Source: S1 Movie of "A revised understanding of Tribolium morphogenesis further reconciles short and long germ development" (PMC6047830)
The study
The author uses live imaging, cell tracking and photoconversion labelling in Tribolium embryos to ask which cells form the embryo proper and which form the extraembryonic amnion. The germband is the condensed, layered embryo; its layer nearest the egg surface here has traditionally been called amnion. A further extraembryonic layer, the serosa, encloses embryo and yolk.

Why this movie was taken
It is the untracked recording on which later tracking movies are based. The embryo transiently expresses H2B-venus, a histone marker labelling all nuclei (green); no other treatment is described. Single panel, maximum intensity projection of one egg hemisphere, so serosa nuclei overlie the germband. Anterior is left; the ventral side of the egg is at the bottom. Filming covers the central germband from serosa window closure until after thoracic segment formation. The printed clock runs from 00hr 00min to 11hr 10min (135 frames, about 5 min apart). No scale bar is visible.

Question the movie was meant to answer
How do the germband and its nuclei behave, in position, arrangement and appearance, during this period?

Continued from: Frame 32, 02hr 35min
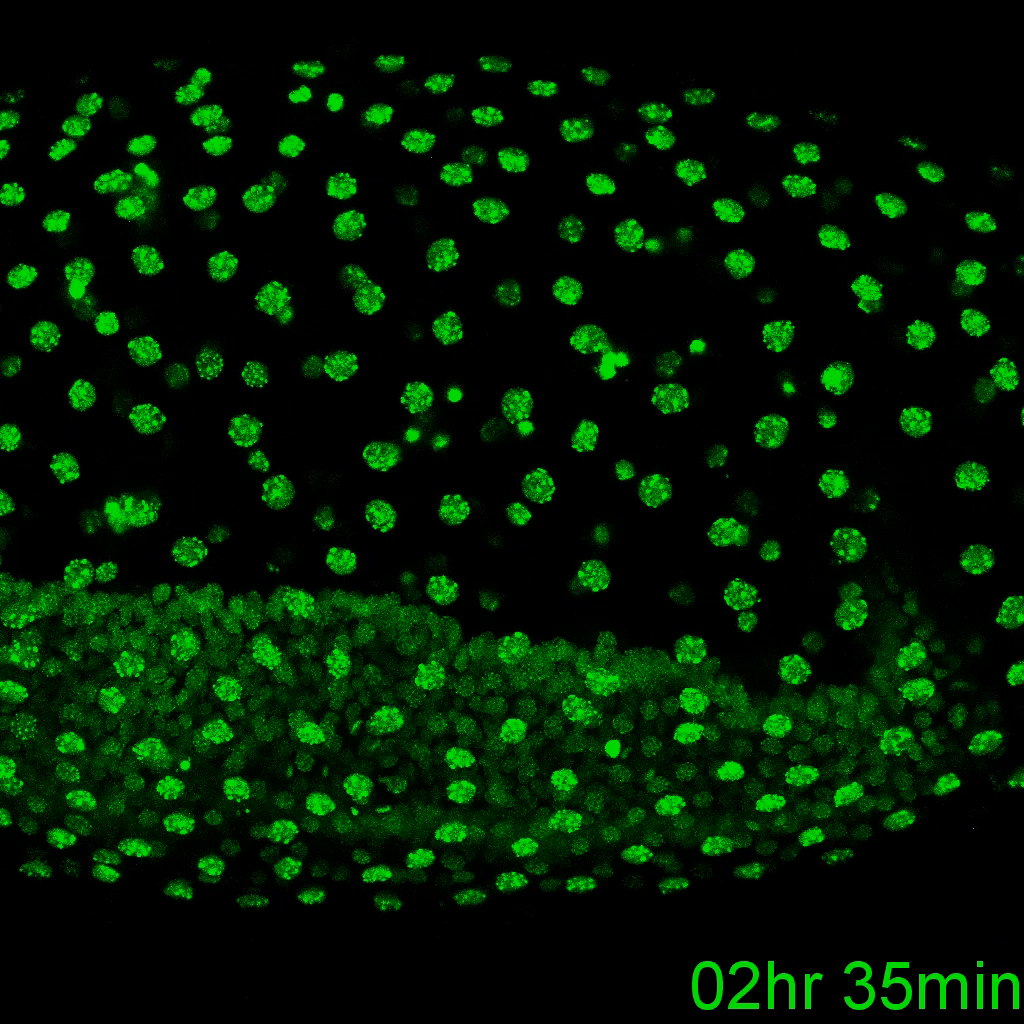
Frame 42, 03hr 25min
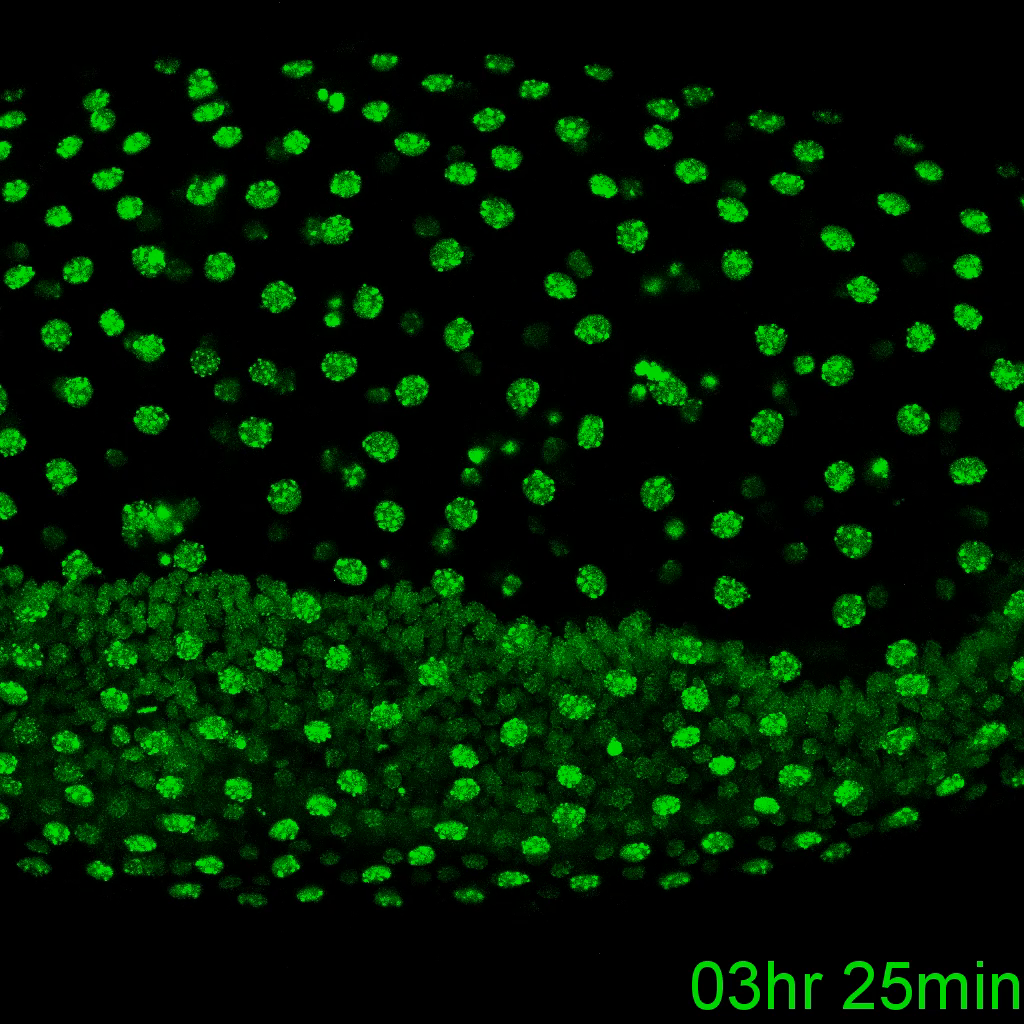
The germband stops its net roll toward the ventral side, while its posterior end lengthens and curves up around the rear of the egg. By 02hr 45min the dorsal margin and the bright body beside it swing back dorsally, then both return ventrally. The dim bodies beneath the almost stationary serosa, probably yolk nuclei, also shift, consistent with continued yolk pulsation. The mid-posterior margin ends farther dorsal than it began, so part of the narrowing I described at 02hr 35min was reversible.

Surface cells keep spreading although the roll has stopped. The tracked patch of surface nuclei grows in area by about a quarter (S2 Movie, same recording), so their thinning is a real change in the layer rather than an effect of turning the egg's contents.

The posterior change is persistent. The narrow notch opens into a broad concavity whose low point moves backward, and densely packed nuclei replace the loose, dim ones there, reaching the edge of view. This fits posterior elongation, although curved tissue rotating into view could contribute.

Along the dorsal margin, the two steps soften into a scalloped edge of distinct round nuclei, so they were probably transient folds rather than segment boundaries. A few scattered metaphase plates show that division continues.

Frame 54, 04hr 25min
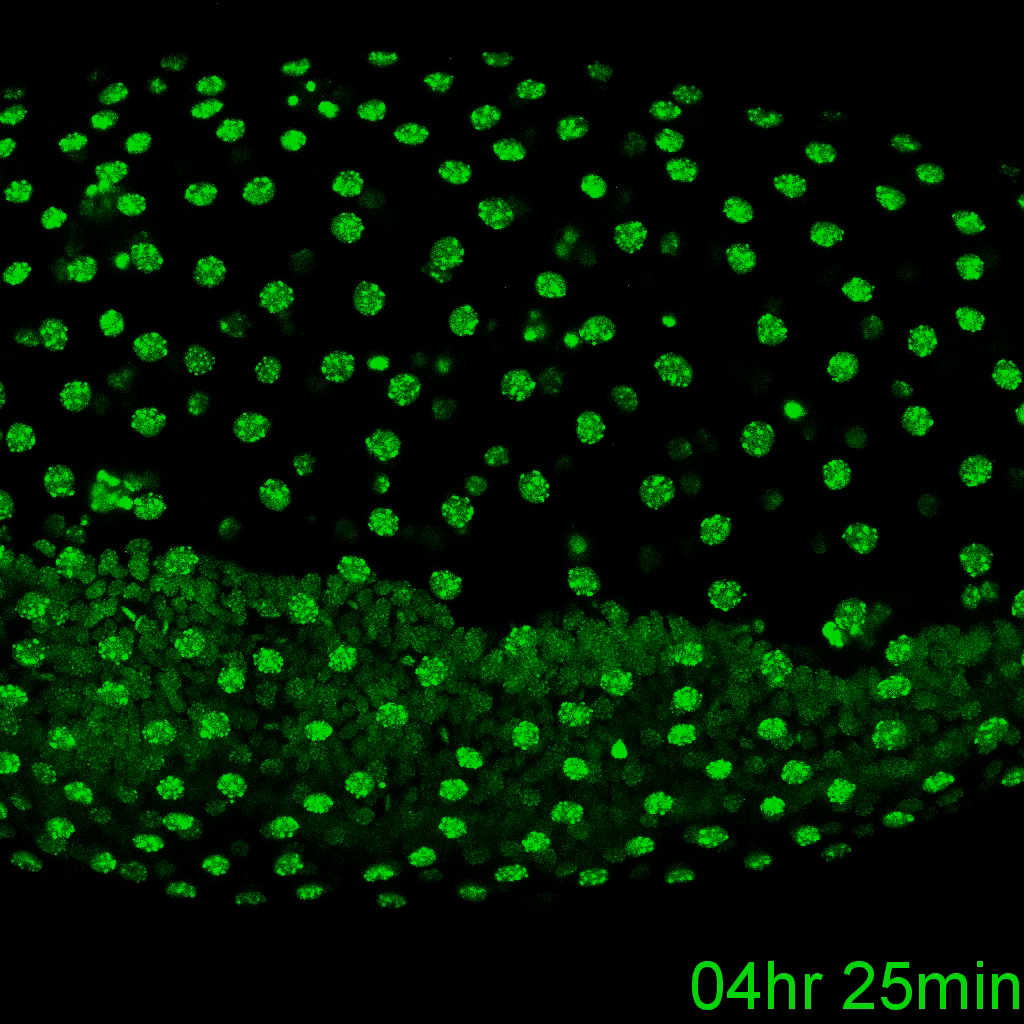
The germband goes through one more strong pulse and then settles into a lobed outline, so regional shape now changes more than overall position. By 03hr 35min its mid-region swells dorsally and the nuclei at that margin line up as a comb. By 03hr 45min the swelling has subsided, while the serosa hardly moves. The comb's quick return and loss suggest that it reflects tilting or compression of the edge rather than lasting differentiation.

A step left midway along the dorsal margin then persists and deepens into an indentation. With the posterior concavity, it divides the visible flank into three broad lobes. These could be regional widening or early segmental bulges, but folding remains possible and the spacing alone cannot decide.

Surface cells spread further and continue to leave the flank. In the anterior lobe their nuclei become more separate, many elongated in varied directions. The tracked surface patch gains about a fifth in area and tracked flank nuclei left in the surface layer fall from about 26 to 18 (S2 Movie, same recording), so both spreading and movement around the edge are under way. A few bright bars there suggest continuing division. The posterior concavity narrows, with little clear further extension.

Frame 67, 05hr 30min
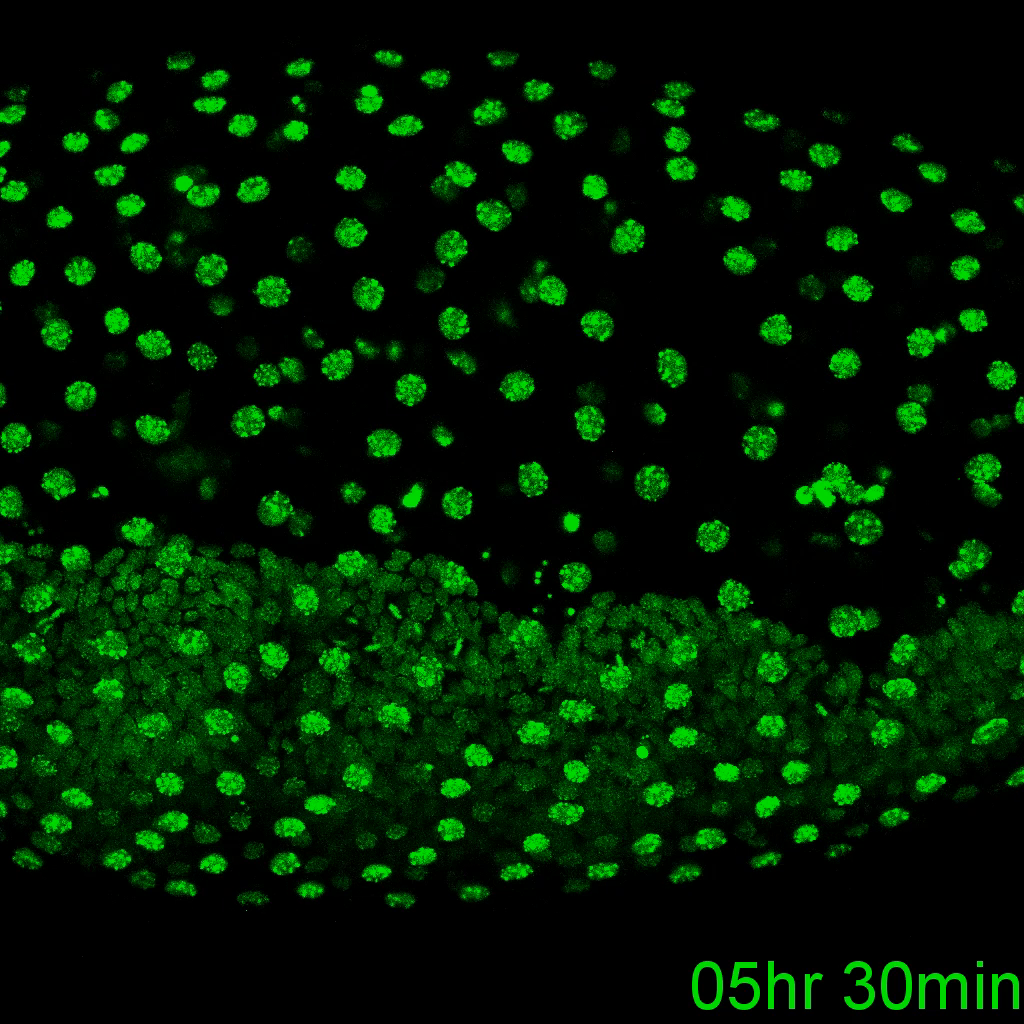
The germband keeps its three-lobed outline through further yolk movement, which makes lasting regional shaping more likely than passing folds. A dim transverse band also appears inside the anterior lobe, patchy around 04hr 45min and running most of the way across it by 05hr 25min, an early sign that this lobe contains more than one unit. Both marginal indentations shift posteriorly, the front one farther, so the anterior lobe lengthens as the middle lobe becomes shorter and rounder. Tracked surface nuclei shift backward too (S2 Movie, same recording), so bulk drift accounts for part of this and elongation or tissue rearrangement for the rest.

The middle lobe swells dorsally around 04hr 45min with elongated, comb-like nuclei, then from 05hr 00min shows smaller, rounder, more separate nuclei along its rim. Tilting could change their look, but tracked flank nuclei left in the surface layer fall from about 18 to 11, so cells are still moving around the edge.

Dividing cells show more bright metaphase-like bars by 05hr 30min, scattered through the anterior and middle lobes. Tiny bright fragments gather at the front indentation from about 05hr 00min, probably from a dying cell.

Bright bodies in the posterior concavity appear by 04hr 35min, and a cluster there ends farther dorsal while the margin stays put, so yolk contents now move separately from the germband.

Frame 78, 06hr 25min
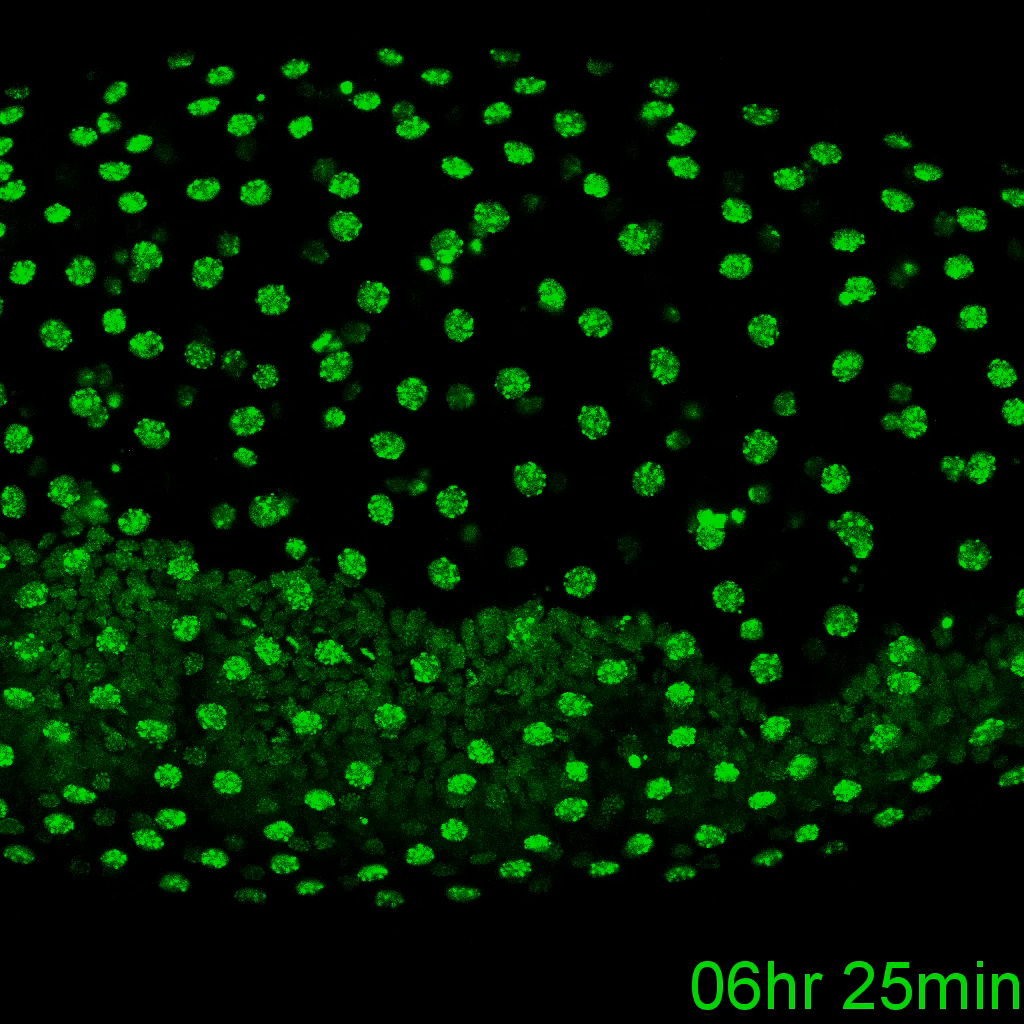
The germband's three lobes shift forward together while the dorsal flank withdraws ventrally. The front indentation, middle lobe and posterior concavity all end farther anterior, and serosa nuclei that overlay their margin are now clear, having barely moved. Tracked surface nuclei move forward as well (S2 Movie, same recording), so this is a bulk displacement, and the backward shift at 05hr 30min was at least partly reversible. A bright yolk-associated cluster moves anteriorly with the lobes until 05hr 40min, then nearly stalls while the lobes drift on. Yolk flow probably starts the displacement, with germband contraction or rearrangement adding to it.

The dim transverse band through the anterior lobe persists and sharpens, with a step in the dorsal margin beside it by 06hr 25min, so that lobe is dividing into two blocks.

The posterior concavity widens and deepens, leaving a narrower visible waist. Convergence or rolling of that flank could cause this.

Germband cells divide in a burst that spans more than one lobe: metaphase-like plates are frequent in the middle lobe and in the adjoining part of the anterior lobe from 05hr 35min to 05hr 55min, thin out after 06hr 00min, and recur in the anterior lobe by 06hr 20–25min. This suggests regional mitotic timing, though not one tied to a single lobe. Round, separate nuclei persist along the dorsal rim, where only a few tracked flank nuclei have yet to leave the surface layer.

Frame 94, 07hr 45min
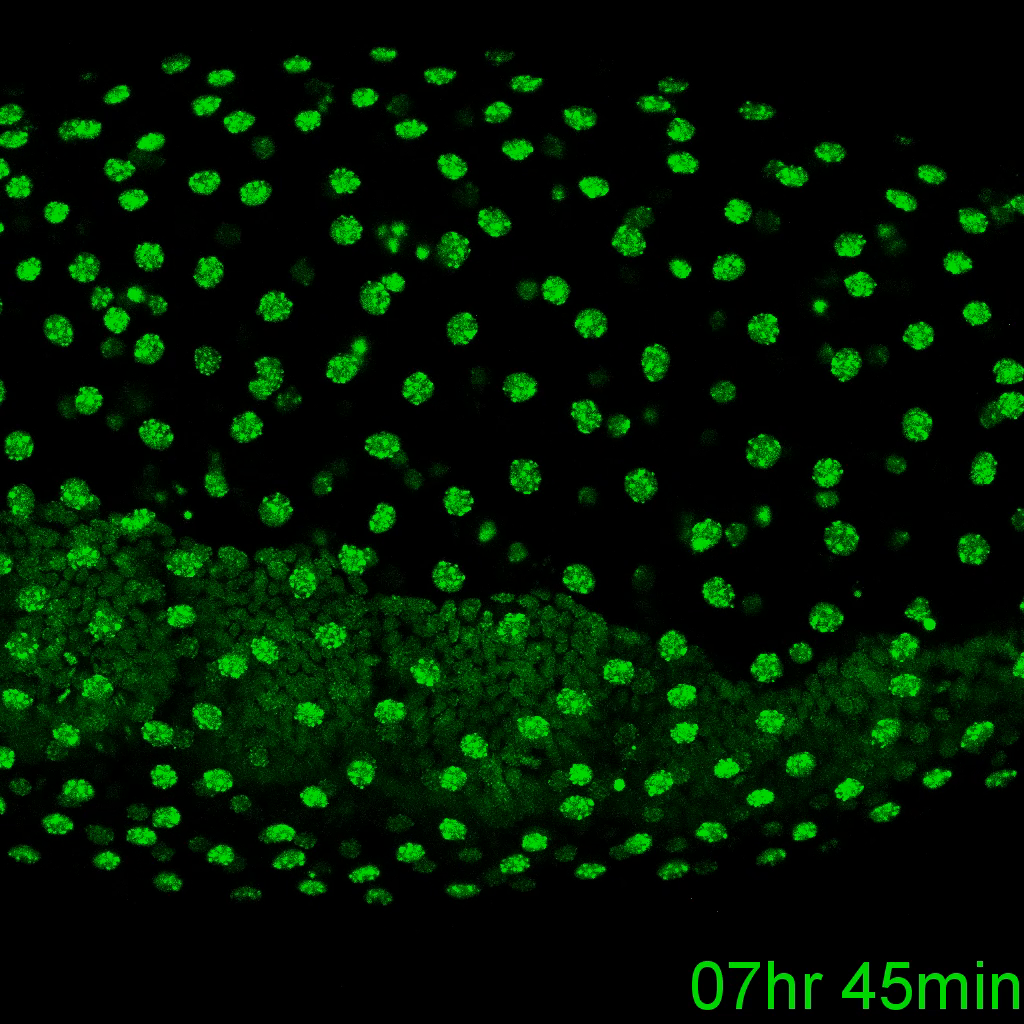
The germband is becoming visibly segmented. The dim transverse band within the former anterior lobe deepens into a groove with a step in the dorsal margin, and from around 07hr 05min a second groove runs inward from the former front indentation. Together they separate dense blocks of roughly similar length. Repeated internal grooves support segmental organization better than the scalloped edge did, so my three-lobe description was too coarse. These are probably developing gnathal or thoracic segments, but nuclei alone cannot assign their identities.

The blocks also shift anteriorly, those behind more than those ahead, so this interval shows no net lengthening in view. The anterior margin swells dorsally around 07hr 20–30min and then partly subsides, while the serosa stays nearly still, consistent with continued yolk pulses beneath it.

Cells divide in one more brief burst: metaphase-like bars crowd the second block and the front of the middle block at 06hr 35–40min, mostly vanish within 5 min, and stay rare afterwards. Such short, shared timing across the future boundary suggests coordinated mitosis that does not follow the blocks.

The surface layer keeps thinning over the blocks as its tracked nuclei move farther apart, and few tracked flank nuclei remain in it (S2 Movie, same recording). Passage around the dorsal edge is therefore nearly complete for that tracked group.

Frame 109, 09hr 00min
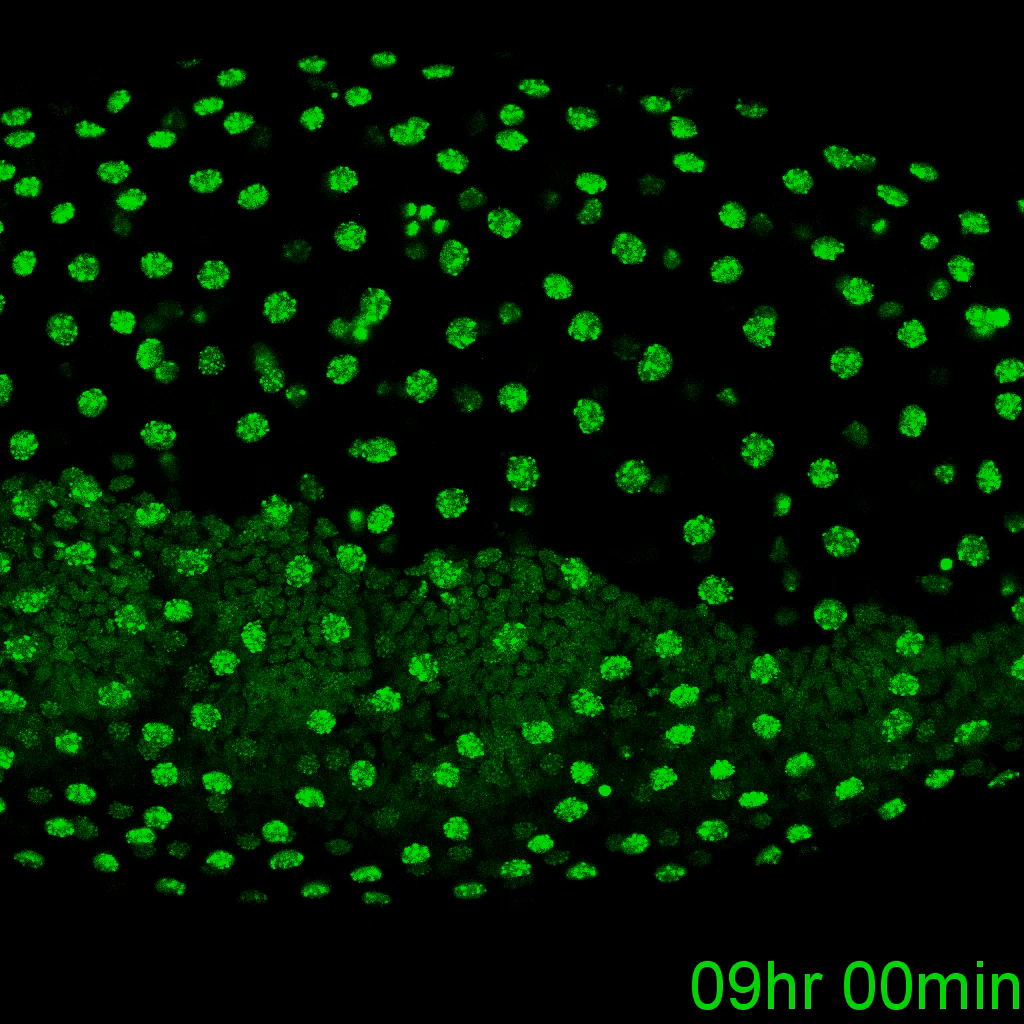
The germband keeps its segmental blocks while its dorsal flank swings back over the egg. The two transverse grooves persist with little net axial shift, which strengthens the segment reading. The margin wavers until about 08hr 50min, then moves dorsally along the anterior and middle blocks by 09hr 00min, passing beneath nearly stationary serosa nuclei that had been clear. Such a late, rapid shift fits another pulse or roll better than steady growth; bulging limb or body-wall primordia could add to it but are not distinguishable here. Bright yolk-associated bodies change position independently of the margin and serosa, so yolk contents are still being stirred.

The posterior concavity becomes shallower and its waist fuller, so the narrowing noted at 06hr 25min was partly reversible.

Germband cells show metaphase-like bars again, in the anterior block from about 08hr 35min and near the second groove by 09hr, suggesting renewed local division. Toward the ventral side, sparse, dim round nuclei lie among the serosa nuclei. Nuclei tracked in the surface layer since the start reach this zone (S2 Movie, same recording), and their patch now covers about 3.4 times its original area, so these belong to the thin, stretched amnion.

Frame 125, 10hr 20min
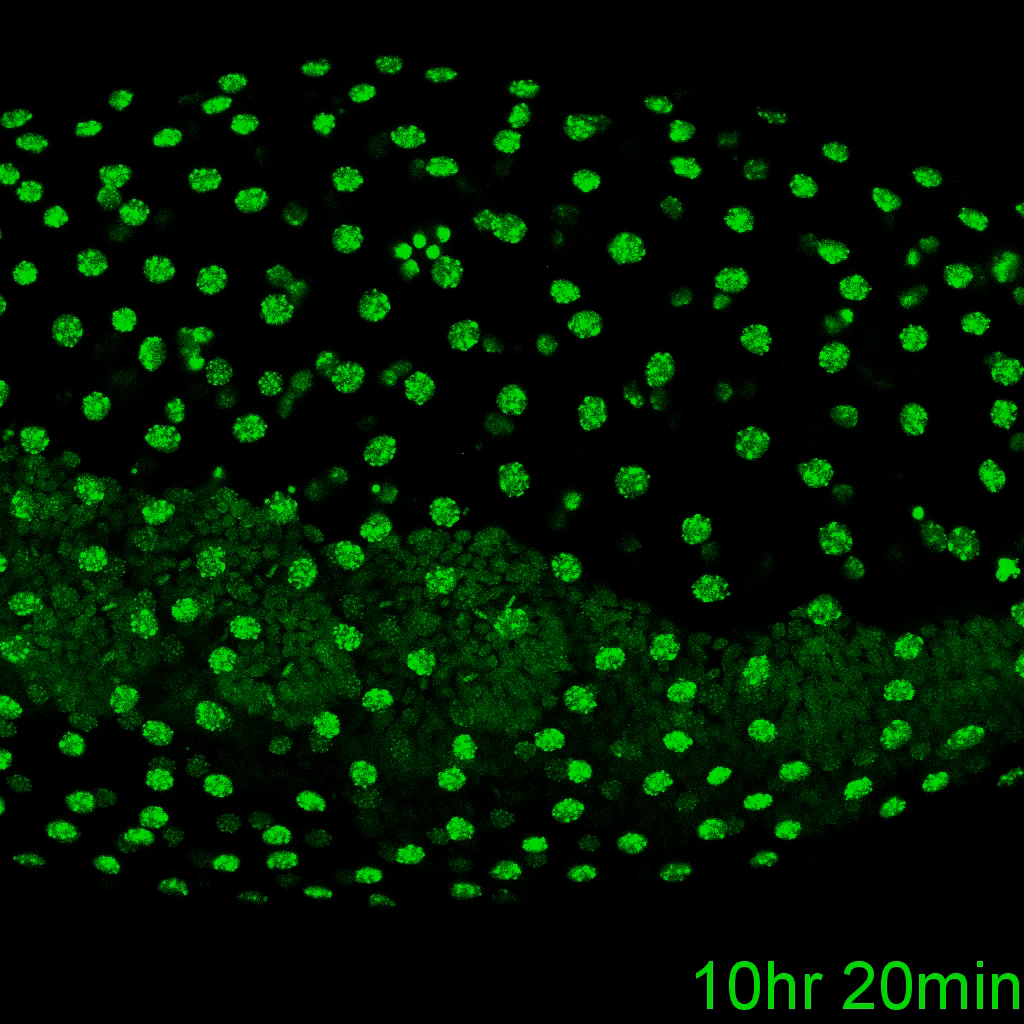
The germband's anterior blocks are separating into rounded segmental units, while their ventral side opens into a zone of sparse nuclei. Along the anterior and second blocks, densely packed nuclei now end at a clear inner edge. Between that edge and the egg's ventral margin, mostly serosa nuclei and dim, round, widely spaced ones remain. The dim nuclei are amnion: nuclei tracked in the surface layer since the start lie throughout this zone as well as over the blocks (S2 Movie, same recording). The dense tissue beneath has therefore moved away from them, as the flank rolls dorsally or the segment halves bulge beside a deeper midline. The blocks could include early limb primordia, but no distinct buds are visible. Posteriorly, dense tissue still reaches farther ventrally.

The middle block's dorsal margin moves dorsally mainly between 09hr 40min and 09hr 55min, then holds through 10hr 20min beneath a nearly still serosa. Tracked surface nuclei move the same way by somewhat less than the edge, which favours a roll of the whole flank with some local bulging. The 09hr 00min displacement has therefore lasted longer than a single pulse. The grooves persist, supporting segmentation.

Metaphase-like bars recur within the blocks, so division continues during segment shaping. Yolk-associated bodies still shift and regroup independently.

